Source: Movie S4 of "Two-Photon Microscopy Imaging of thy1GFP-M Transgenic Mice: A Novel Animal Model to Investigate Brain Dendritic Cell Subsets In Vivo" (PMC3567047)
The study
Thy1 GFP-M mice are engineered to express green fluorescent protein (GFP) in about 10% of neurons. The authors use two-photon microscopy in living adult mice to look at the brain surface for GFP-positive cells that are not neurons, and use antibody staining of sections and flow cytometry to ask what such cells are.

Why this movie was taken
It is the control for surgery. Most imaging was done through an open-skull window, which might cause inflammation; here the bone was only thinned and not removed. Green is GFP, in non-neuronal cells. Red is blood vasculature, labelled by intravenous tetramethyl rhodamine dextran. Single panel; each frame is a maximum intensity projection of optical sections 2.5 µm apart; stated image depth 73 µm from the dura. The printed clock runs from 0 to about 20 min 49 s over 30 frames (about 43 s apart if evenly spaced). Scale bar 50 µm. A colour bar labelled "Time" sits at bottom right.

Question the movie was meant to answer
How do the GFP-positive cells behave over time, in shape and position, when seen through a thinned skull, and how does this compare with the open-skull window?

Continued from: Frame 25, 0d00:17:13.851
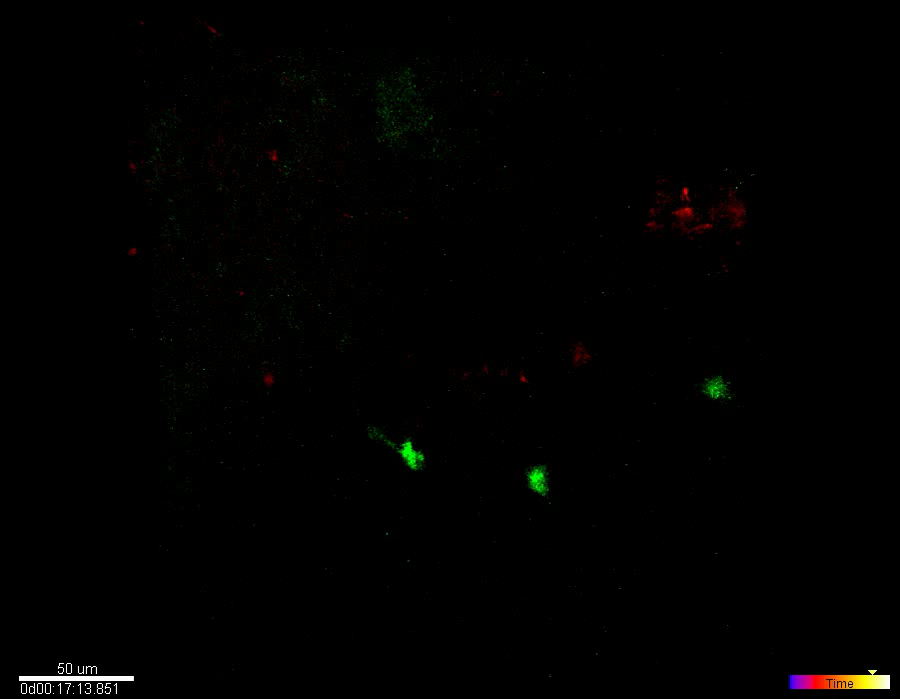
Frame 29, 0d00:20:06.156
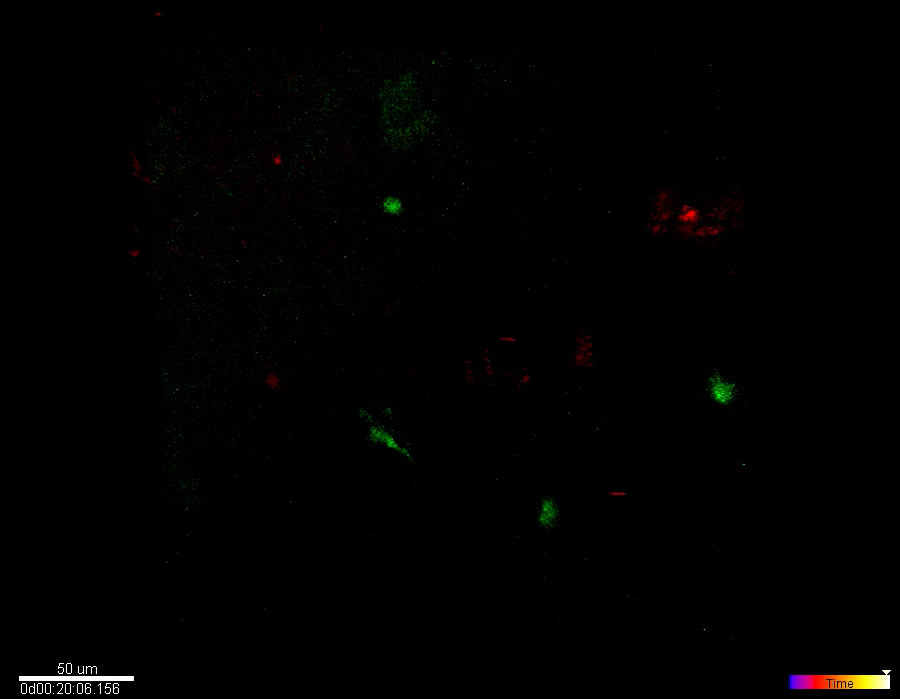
The round cell keeps crawling away from the small vessel, covering about 15 µm in 172 s, near 5 µm/min after allowing for slight drift. It trails a dim tail, gathers up, appears to stretch to about 18 µm almost in place, then is compact again further on. The tail coincides with a doubled dextran patch, and the dim cell lengthens along the same axis in the same scan as the later stretch, so pulsation probably shapes both episodes. Continued dimming supports sinking out of depth, or a shift of the imaged depth.

The lower cell first shows two bright lobes, perhaps a real split or a doubled image, then flows along its thread's direction, its body shifting about 14 µm relative to the tissue to where the knob lay and leaving a tapered rear. My "anchored body" was therefore only temporary; this process preceded movement.

Compact cells now appear abruptly: one about 6 µm wide together with a faint spot some 75 µm from it, then, 43 s later, one of similar size about 60 µm from the first, which has vanished, and about 16 µm from where the spot was. Sixty micrometres is too far for crawling in 43 s, so these are probably different cells, or cells carried in blood or cerebrospinal fluid, though no dextran marks a vessel there.

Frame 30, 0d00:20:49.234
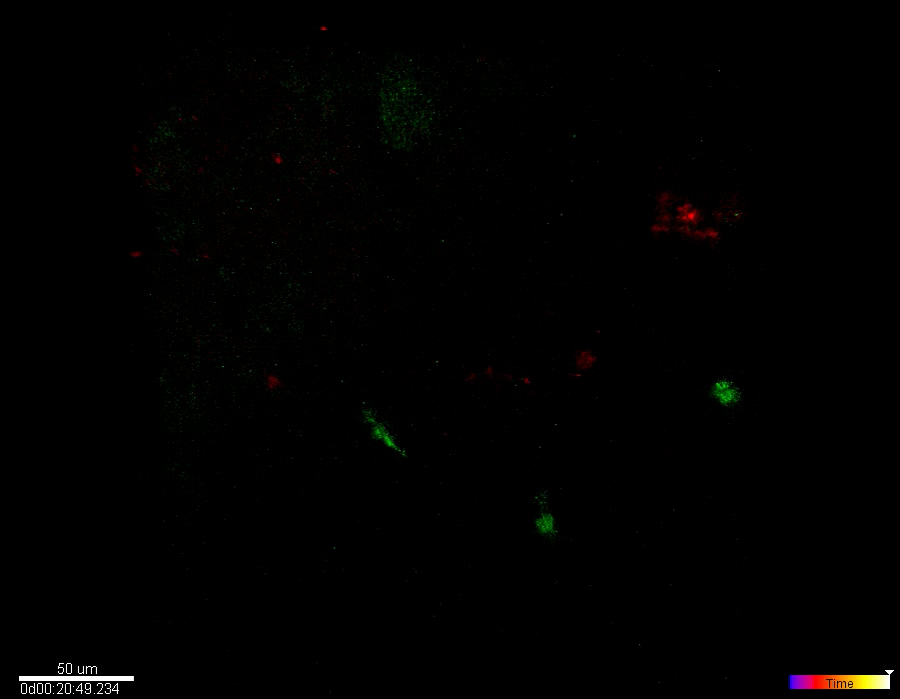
The GFP-positive cells are still active at the end of the 20 min, each in its own way. The round cell keeps crawling: its body moves about 5 µm further from the small vessel in 43 s, near 7 µm/min, while the dextran flecks shift by less than 1 µm. A faint extension trails behind it, making about 21 µm in all. This may be its rear, although earlier pulsation stretched cells toward the same side. It remains much dimmer than at the start but fades no further, so sinking out of depth is still possible. The dim cell, by contrast, is now the brighter of the two; it stays compact, about 12 µm across, and shifts only 1–2 µm, little more than the tissue.

The lower cell folds its forked front into one slender tip and draws its tapered rear in by about 3 µm, with little travel. The compact newcomer is gone within 43 s, again fitting a cell carried in blood or cerebrospinal fluid, or a depth change.

Crawling and probing therefore do not require skull removal, though thinning might itself stimulate them. Immune identity remains likely but unproven here; staining and flow cytometry must settle it.

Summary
GFP-positive cells at the brain surface crawl and probe beneath thinned bone, each in its own way. The round cell travels throughout: it reaches a small dextran-labelled vessel by 3:35, moves off its other side from 7:53, and ends about 92 µm from its start after subtracting tissue drift (roughly 15 µm in all). That averages about 4.4 µm/min, probably by actin extension and myosin contraction. Some of its repeated stretching is not its own: stationary dextran patches double by up to 8–9 µm along the same axis around several of those scans, and the dim cell stretches with it (13:38 and 19:23), as pulsation would do. Its displacement is far larger than this. The lower cell puts out and retracts processes but wanders, ending only about 7 µm from its start relative to the tissue. The ragged cell spreads, narrows to a streak by 7:53, and is gone by 14:21.

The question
Through thinned bone, these cells differ in movement: one migrates persistently (0:00, 3:35, 7:53, 14:21 and 20:49), one probes and wanders, one remodels and disappears, and one shifts slowly. Neighbouring dextran landmarks drift far less than the round cell moves, so its migration is real. The movie answers the behavioural part clearly for these few cells: opening the skull is not required. The comparison is only partly answered. The companion movies, probably made through open windows, show similar behaviours: a pial cell changing shape in place, a cell translating within the brain, and compact cells visible for a single frame. They show no usable scale, so speeds cannot be compared. In other work through thinned skull, T cells in uninfected mouse meninges averaged 3.4 µm/min (PMC4400075), close to the round cell, so its speed needs no injury to explain it. Open-skull windows induced astrogliosis where thinned ones did not (PMC5249218), but thinning could still stimulate cells. The motility and lack of neurites fit immune cells, but do not prove that identity.

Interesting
1. The round cell passes a small vessel and keeps its general heading. It may follow a chemical cue, a fibre or a perivascular channel, or simply be persistent. The crossing is fairly certain; guidance is a guess. Track many cells against collagen second-harmonic signal and vessel walls, and block chemokine receptors.

2. The originally dim cell brightens while the traveller dims, which argues against uniform bleaching. The large vessel also dims to about a fifth as a diffuse GFP patch brightens several-fold, so a shift or tilt of the imaged depth is a strong alternative to cells changing depth. Relative to the tissue, the dim cell moves about 22 µm, a shift that drift largely hid. I am moderately sure of that movement, and unsure of the depth. Full stacks with layer landmarks would test it.

3. Compact cells appear for single frames, near 5:01 and around 20 min. They may be blood-borne cells pausing in vessels, cells floating in cerebrospinal fluid, or cells crossing the imaged depth. Confidence is low. Faster volume imaging with labelled vessel walls and intravenous anti-CD45 would distinguish these.

